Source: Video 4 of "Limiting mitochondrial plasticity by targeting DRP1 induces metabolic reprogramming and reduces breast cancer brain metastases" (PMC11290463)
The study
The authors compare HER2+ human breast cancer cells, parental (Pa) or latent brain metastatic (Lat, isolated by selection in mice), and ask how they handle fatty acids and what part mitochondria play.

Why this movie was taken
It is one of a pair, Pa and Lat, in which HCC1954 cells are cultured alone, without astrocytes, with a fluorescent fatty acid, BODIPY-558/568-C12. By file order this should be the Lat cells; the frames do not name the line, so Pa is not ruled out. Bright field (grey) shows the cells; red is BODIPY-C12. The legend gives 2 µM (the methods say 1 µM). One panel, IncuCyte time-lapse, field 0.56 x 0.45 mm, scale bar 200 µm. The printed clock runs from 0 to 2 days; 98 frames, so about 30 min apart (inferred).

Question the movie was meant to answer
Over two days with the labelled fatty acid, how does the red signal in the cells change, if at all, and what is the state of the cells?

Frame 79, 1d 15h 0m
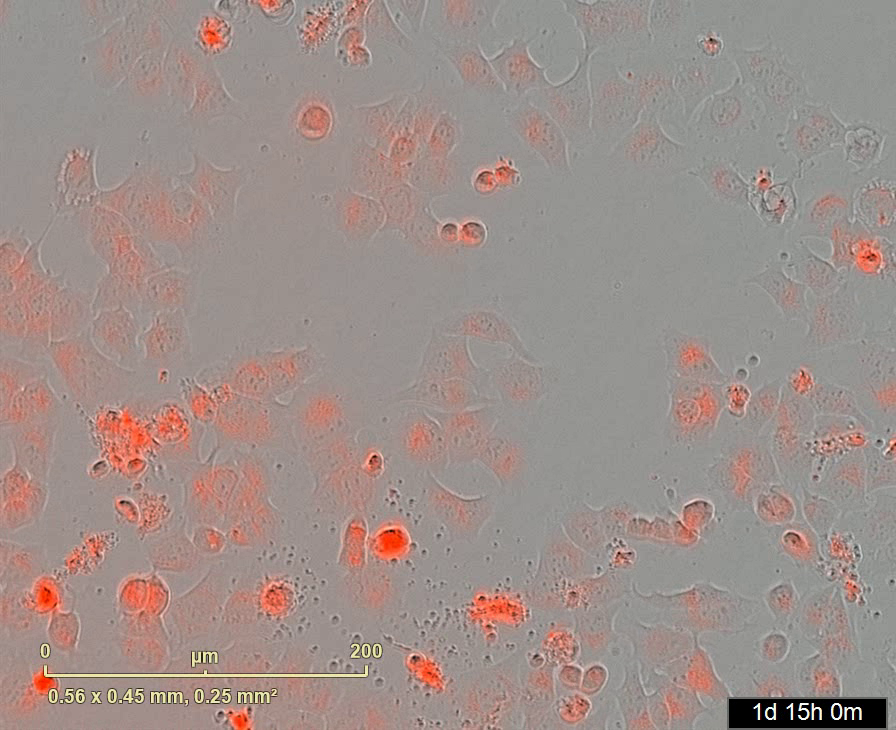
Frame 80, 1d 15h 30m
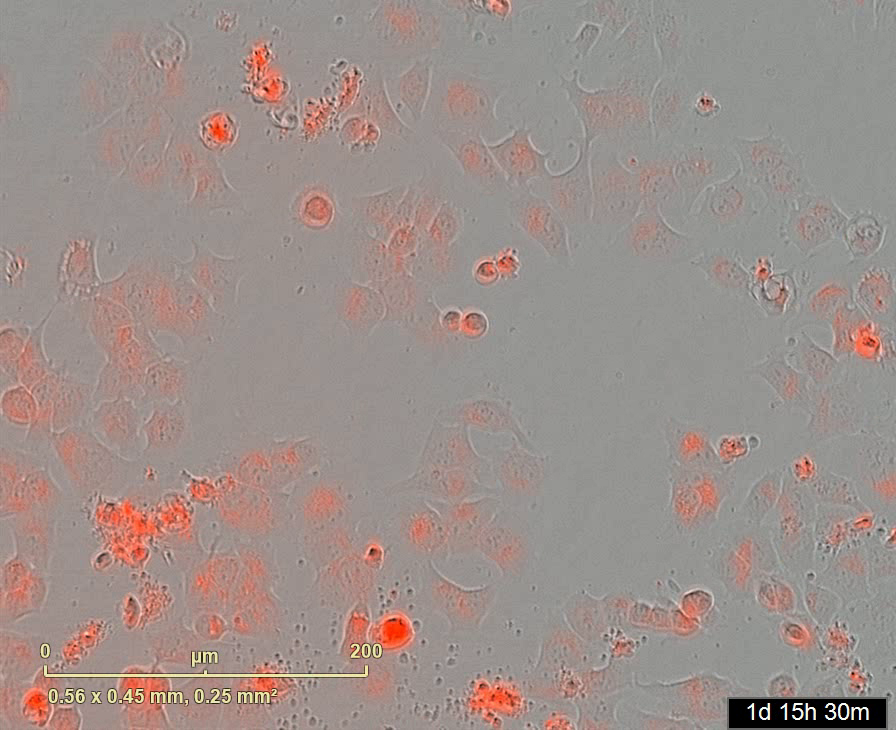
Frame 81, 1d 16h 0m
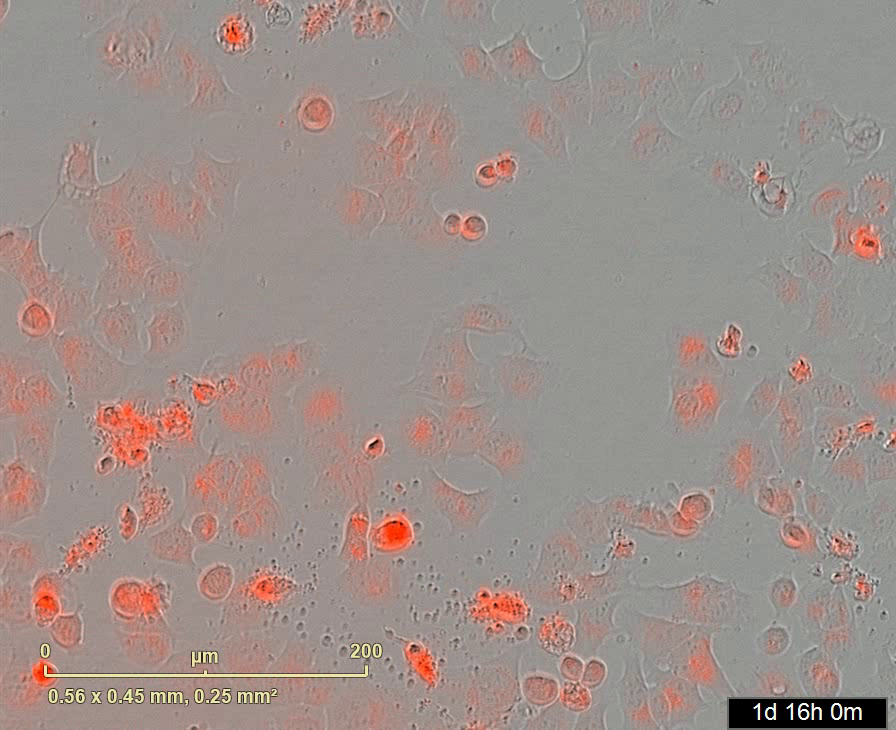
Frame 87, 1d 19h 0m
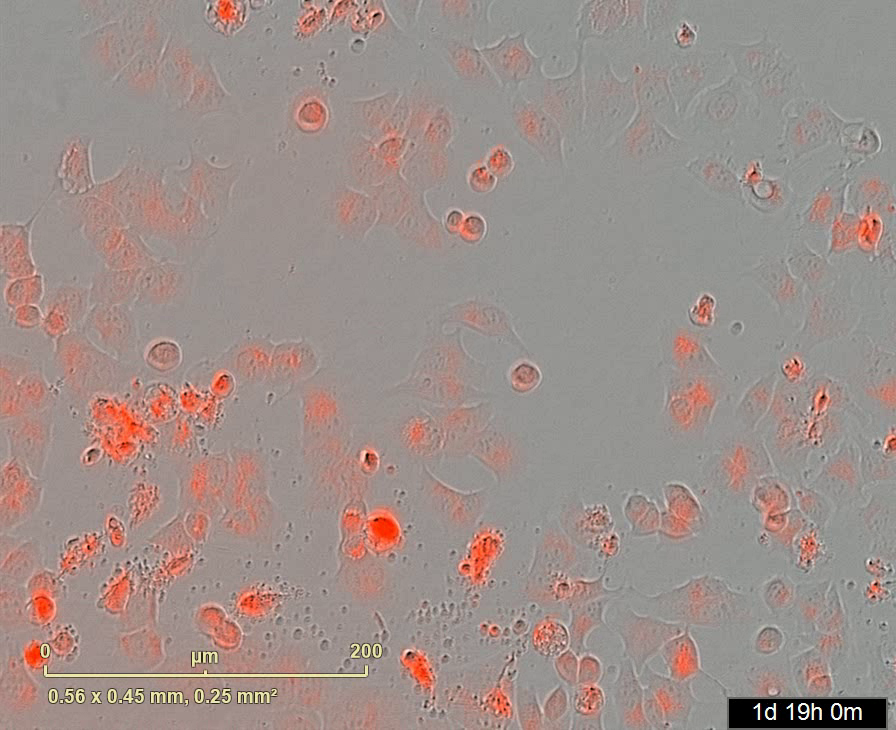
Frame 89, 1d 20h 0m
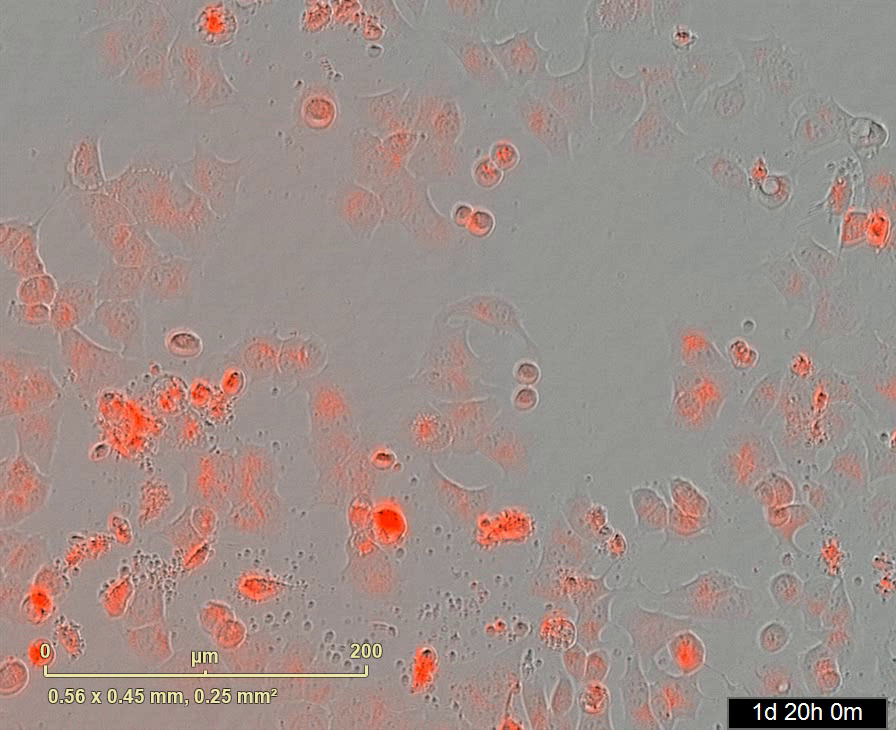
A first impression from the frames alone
A cell that blebbed and detached later becomes smooth, tapered and displaced: possible recovery from the brink of death. Seen: the spread granular cell blebs and pulls free at about 1d 14:30-15:00. It stays near the same place as a bright, bead-rimmed body until about 1d 21:30. By 1d 22:30-23:30 its outline is smooth with a tapered tail, and it shifts about 20 µm by 2d. The earlier notes did not link the blebbed body to the tapered cell; the close-ups allow that link. Known: some cells recover after apoptotic blebbing (anastasis), and weakly adherent cells can move in an amoeboid way. Inference: recovery is possible, but a corpse that shed its blebs and drifted would look similar.

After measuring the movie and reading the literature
Dying cell loses its blebs, then shifts
One fat-loaded breast cancer cell collapses into a beaded ball and, over about eight hours, becomes a smooth teardrop that then shifts about 30 µm, but it shrinks, never re-spreads while filmed, and makes its largest jump in the same half hour as a nearby beaded body, so it is more likely a late-stage dying cell than a recovered one; no viability dye was used to settle this.

First the limits: this is one cell, and no dye for viability or caspase activity was used, so life or death cannot be tested here.

The first reader linked a cell that blebbed and pulled free to a smooth, tailed cell seen hours later. The link holds. The spread granular cell of frames 77-78 is a round beaded ball by frame 79 (1d 15:00), a beaded teardrop by frame 81, and can be followed to frame 97. From about frames 93-95 its edge is smooth and its tail bare; a crude bead count falls from about 23 to 6-11. It then shifts about 30 µm, 21 µm of it in the final interval. A field jump at frame 80 and a repeated last frame do not explain this.

Recovery is not supported. The cell never re-spreads in the frames available. Its area falls from about 399 to 328 µm² and its summed red by about 16%. Its final jump is a slide without rotation. In 95-96 only 2 of 31 matched red bodies moved over 5 µm, this one and a detached beaded body, both leftward. In 96-97, 4 of 32 did, and three, this one included, went left by 17-25 µm. That suggests loosely held bodies were carried together.

The drift case has weak points. In the last interval 28 of 32 bodies stayed put. The two bodies' vertical steps do not match, and their horizontal steps match only from frame 88 on, a window chosen afterwards. Small debris could not be tracked. Active movement of a detached, living cell is therefore not excluded.

A smooth edge alone is not rescue. Bead counts also fell in 2 of 3 comparison bodies; one did not change. The bright neighbour blebbed, became a smooth ball within about two hours and later turned grainy. A late apoptotic stage without blebbing, with shrunken cells, is already described (PMC2363987). Filmed recoveries elsewhere followed removal of the stress and regained normal shape.

The paper offers these movies as lipid uptake and cell death. Extended Data Fig. 1k prints this body at 48 h without comment; Extended Data Fig. 2b plots the death. Two regions of the paired movie showed no counterpart.

Best account: one late-stage dying cell that lost its beads and probably drifted. The film stops about 2 h after its edge smooths. Longer filming with caspase and membrane-integrity reporters would settle it.

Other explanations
Recovery from the brink of death (anastasis): about 8%. For: beads lost, smooth edge, bare tail trailing the movement. Against: no re-spreading, area and red falling, no reported removal of the fatty acid, shift shared with a beaded body. Published recoveries followed stress removal and regained normal shape.
Never committed to death - detached, blebbing, viable cell that became polarised and moved: about 10%. For: teardrop, 30 µm left and up in about 1.5 h, 28 of 32 bodies did not move. Against: rigid slide at the last step, no protrusion seen, same intervals as the slug.
Two objects swapped between frames: under 2%. Against: same size, dye level and place with gradual change.
Display artefact (field jump, duplicate frame, focus): excluded as the whole account; attached cells are stable in 94-97 apart from up to about 3 µm in 95-96.

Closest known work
Nearest: PMC2363987 (opened): D283 medulloblastoma cells bleb, then enter a late apoptotic stage with no blebbing and strong shrinkage. Same: blebbed, then bead-free and smaller. Differs: kinase-induced death; no fatty acid, teardrop or shift in the passages read; shrinkage here after rounding is only about 18%. What is left as new: only the teardrop outline and late shift of one cell under labelled fatty acid, which is a detail, not a new kind.
PMC6170572 (opened): review of recovery after apoptosis, blebs and apoptotic bodies re-fusing in HeLa cells after washout. Same: blebs disappear. Differs: normal shape regained after stimulus removal.
PMC12877012 (opened): 661W cells lose rounding and blebs within 2.5 h of staurosporine removal. Same contrast.
PMC11799124 (opened): non-adherent apoptotic-looking melanoma cells that can recover; flow cytometry and markers, no such tracking in the passages read.
PMC12401683 (opened): apoptotic bodies and secondary necrosis; context only.
PMC10290709 (abstract in search only): breast cancer cells surviving caspase activation after chemotherapy.

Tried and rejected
Whole-field registration misfit some blocks because loose bodies moved; replaced by an attached landmark. Frames 84-86 merged the target with touching cells. The slug track lost frame 97 when it met the bright body; replaced by template match. Small debris beads matched poorly (0.35-0.48), so debris flow could not be measured. A field-wide step test of all red bodies was added: it supports a shared leftward step for a few loose bodies in 95-97 but no general flow, and no common direction in most earlier intervals. A claim of flow throughout the movie was dropped. A claim that all bodies lose beads was dropped, since one of three did not.

